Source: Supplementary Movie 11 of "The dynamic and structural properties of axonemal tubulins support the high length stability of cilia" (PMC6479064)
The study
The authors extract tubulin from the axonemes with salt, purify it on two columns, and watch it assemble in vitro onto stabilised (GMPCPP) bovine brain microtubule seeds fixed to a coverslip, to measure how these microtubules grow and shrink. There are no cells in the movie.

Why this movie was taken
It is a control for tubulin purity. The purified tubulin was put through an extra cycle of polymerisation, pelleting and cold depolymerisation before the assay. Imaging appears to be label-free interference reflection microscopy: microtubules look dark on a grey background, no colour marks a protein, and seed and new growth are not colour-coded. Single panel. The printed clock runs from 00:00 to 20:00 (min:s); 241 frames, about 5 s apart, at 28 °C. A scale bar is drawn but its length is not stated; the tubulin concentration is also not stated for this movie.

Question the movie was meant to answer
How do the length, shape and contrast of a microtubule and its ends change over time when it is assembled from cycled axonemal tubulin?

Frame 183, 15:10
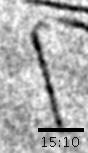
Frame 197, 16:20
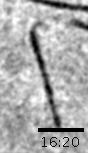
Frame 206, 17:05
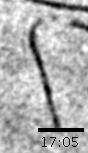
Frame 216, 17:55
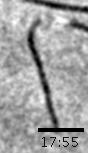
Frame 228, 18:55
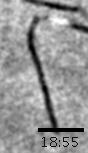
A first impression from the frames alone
The two incomplete ends may touch and form a raised bridge that holds or pulls the main curl. Seen: the neighbour's pale taper reaches toward the curl at 14:50-15:25. A small dark spot remains near the curl tip at 16:00-16:10, and the main end bends within the next half minute. From 17:40 to 19:40 a light patch stays in nearly one place beside the neighbour, with a dark spot on its far side that lies closer to the main tip by 18:55. At 19:45 a pale line runs from the neighbour almost to the main tip. Inference: a free raised end should fluctuate, whereas an arch held at both ends would keep a fixed light middle for two minutes. Open sheets could stick through exposed lateral surfaces, and contact could explain why the main tip hardly moved while lattice behind it bowed. The order of events suggests this but does not show contact.

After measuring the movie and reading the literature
Bright gap is probably a lifted tip
The bright patch and dark spot between two microtubule ends are real, but an isolated microtubule with nothing to touch shows the same dark-bright-dark pattern, so they more likely mark one end rising off the glass than two ends joined in a bridge.

First, what is missing: nobody measured height or labelled the two microtubules differently, so neither a lifted tip nor contact is directly shown. The comparison rests mainly on one isolated end.

Two microtubules point toward each other. Late in the movie a bright patch sits beyond the neighbour's dark end, with a dark spot on the far side, near the main curled tip. The first reader proposed a raised arch joining the two ends and pulling the curl.

Most of what was seen is there. The patch peaks at 0.74 of a microtubule's contrast, above all 2,000 empty windows, and collapses in one frame at 238. The spot is above noise in 4 of 4 blocks after frame 225. It is lost in all 3 blocks at 213-224, so it cannot be followed as one moving object. The main lattice bows suddenly around frames 197-201, the largest of 113 steps tested.

The bridge does not follow. In interference reflection, an object lifted from glass passes from dark to bright to dark, so one tilted end can draw the pattern. In the paper's Movie 1, an isolated bottom end does so in 5 of 5 blocks, as steadily as here; its other end does in 1 of 5. Movie 3 has a bright free end in 27 of 60 blocks. Movies 7 and 12 do not clearly repeat it. Thus 2 of 5 other movies have the patch without a partner, and 1 of 5 has the full sequence.

Contact was tested directly. In 5 of 5 blocks the gap between main tip and spot is lighter than blur alone predicts, so there is no sign of an extra dark link. A faint or mid-height link would be missed. At the bow, the candidate spot was about 1 um from the main tip, and at the patch's collapse the main tip stayed put, one event.

Against my reading: a weak correlation between tip and patch (rho 0.44, uncorrected p 0.04), a quadratic extrapolation of the neighbour that misses the patch, the broken spot track, the unexplained collapse, and no equivalent bow in Movie 1's dark lattice. The bow's cause is therefore unknown.

The source paper reports dim curved tips that darken and straighten (Figs 4, 5, Supplementary Fig. 5), not a bridge; a reviewer raised out-of-plane bending. I put a lifted end at about 75% and contact below 10%. The optics are known (PMC6992375), leaving little new. Multi-wavelength imaging would test it.

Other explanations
1. Bridge holding or pulling the curl (about 8%).
Against: (a) in 5 of 5 separate time blocks from frame 218 to 241 the gap between main tip and spot is lighter than blur of two separate objects predicts (observed +0.25, +0.06, -0.15, -0.15, -0.03; predicted -0.09, -0.13, -0.22, -0.25, -0.12). Profile noise is 0.11, so only the first two differ individually; there is no excess dark link, but a faint or mid-height link would be invisible. (b) When the bow formed (197-201), the candidate spot was at x about 54-56 and the tip at about 39, roughly 1 um apart, though the spot was only borderline then. (c) At the 237-238 collapse the main tip did not move (y 13.0 to 13.1), n=1 event.
For: the bow is abrupt and follows the neighbour's taper; tip y against patch x gives rho=0.44, p=0.04, and tip y against spot x rho=0.42, p=0.06, the strongest of six pairs, uncorrected, in drifting autocorrelated data. Spot and tip are 9-10 px (about 0.6 um) apart late, near the 6.2 px blur width.
2. Bow from the main end's own closure, without a partner: plausible from the paper's model, untested. M1's isolated ends reorganise abruptly (visible end offset -20.8 to -3.2 px at frames 140-143; 18.6 to 3.0 px at 161-164), but these ends also leave the dark height zone. I found no abrupt bow in M1's fully dark lattice, which counts against this as a demonstrated control.
3. Unrelated debris plus a bright particle: about 12%; raised because the spot track is broken. M1 frame 150 shows a large bright blob away from the filament.
4. Splice, scaling or compression: about 2%; the patch survives normalisation.

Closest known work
PMC6992375 (opened): nearest. IRM of gliding bacteria, giving the equation by which a body lifting off glass goes dark, bright, dark. Same optics; object and confocal mode differ. What is left here is only an instance on a microtubule end.
PMC6479064 (source, opened): same tubulin, dim curved tips, and the same bright patches in its Movies 1 and 3; no contact claimed.
PMC11451753 (opened): IRM of microtubules in vitro; the passages returned contain no tilted-tip analysis.
PMC4999061 (not opened, abstract opening only): annealing of taxol-stabilised microtubules end to end; a resemblance, not a test.
PMC4161974 was opened by mistake and is irrelevant. Nine searches on optics, annealing and tip shape found no raised bridge between sheets; they cover open-licence titles and abstracts only.

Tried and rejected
My first draft counted patches in 4 of 5 movies from a montage; a null test leaves 2 of 5. It also treated the spot as one growing end; the track is broken at 213-224, so that claim is dropped. It credited M1 with reproducing the bow; it does not. Dark-bright-dark at M1's top end was narrowed to 1 of 5 blocks. Background correlation for drift was rejected as probably camera-fixed pattern (a check failed). Phase correlation on a tilted rod is ambiguous along its length. Bend x at a fixed row mixes in whole-shaft shift, so shaft-relative shape was used. The global bright detector scored low even in movies with visible patches, so it was not used.

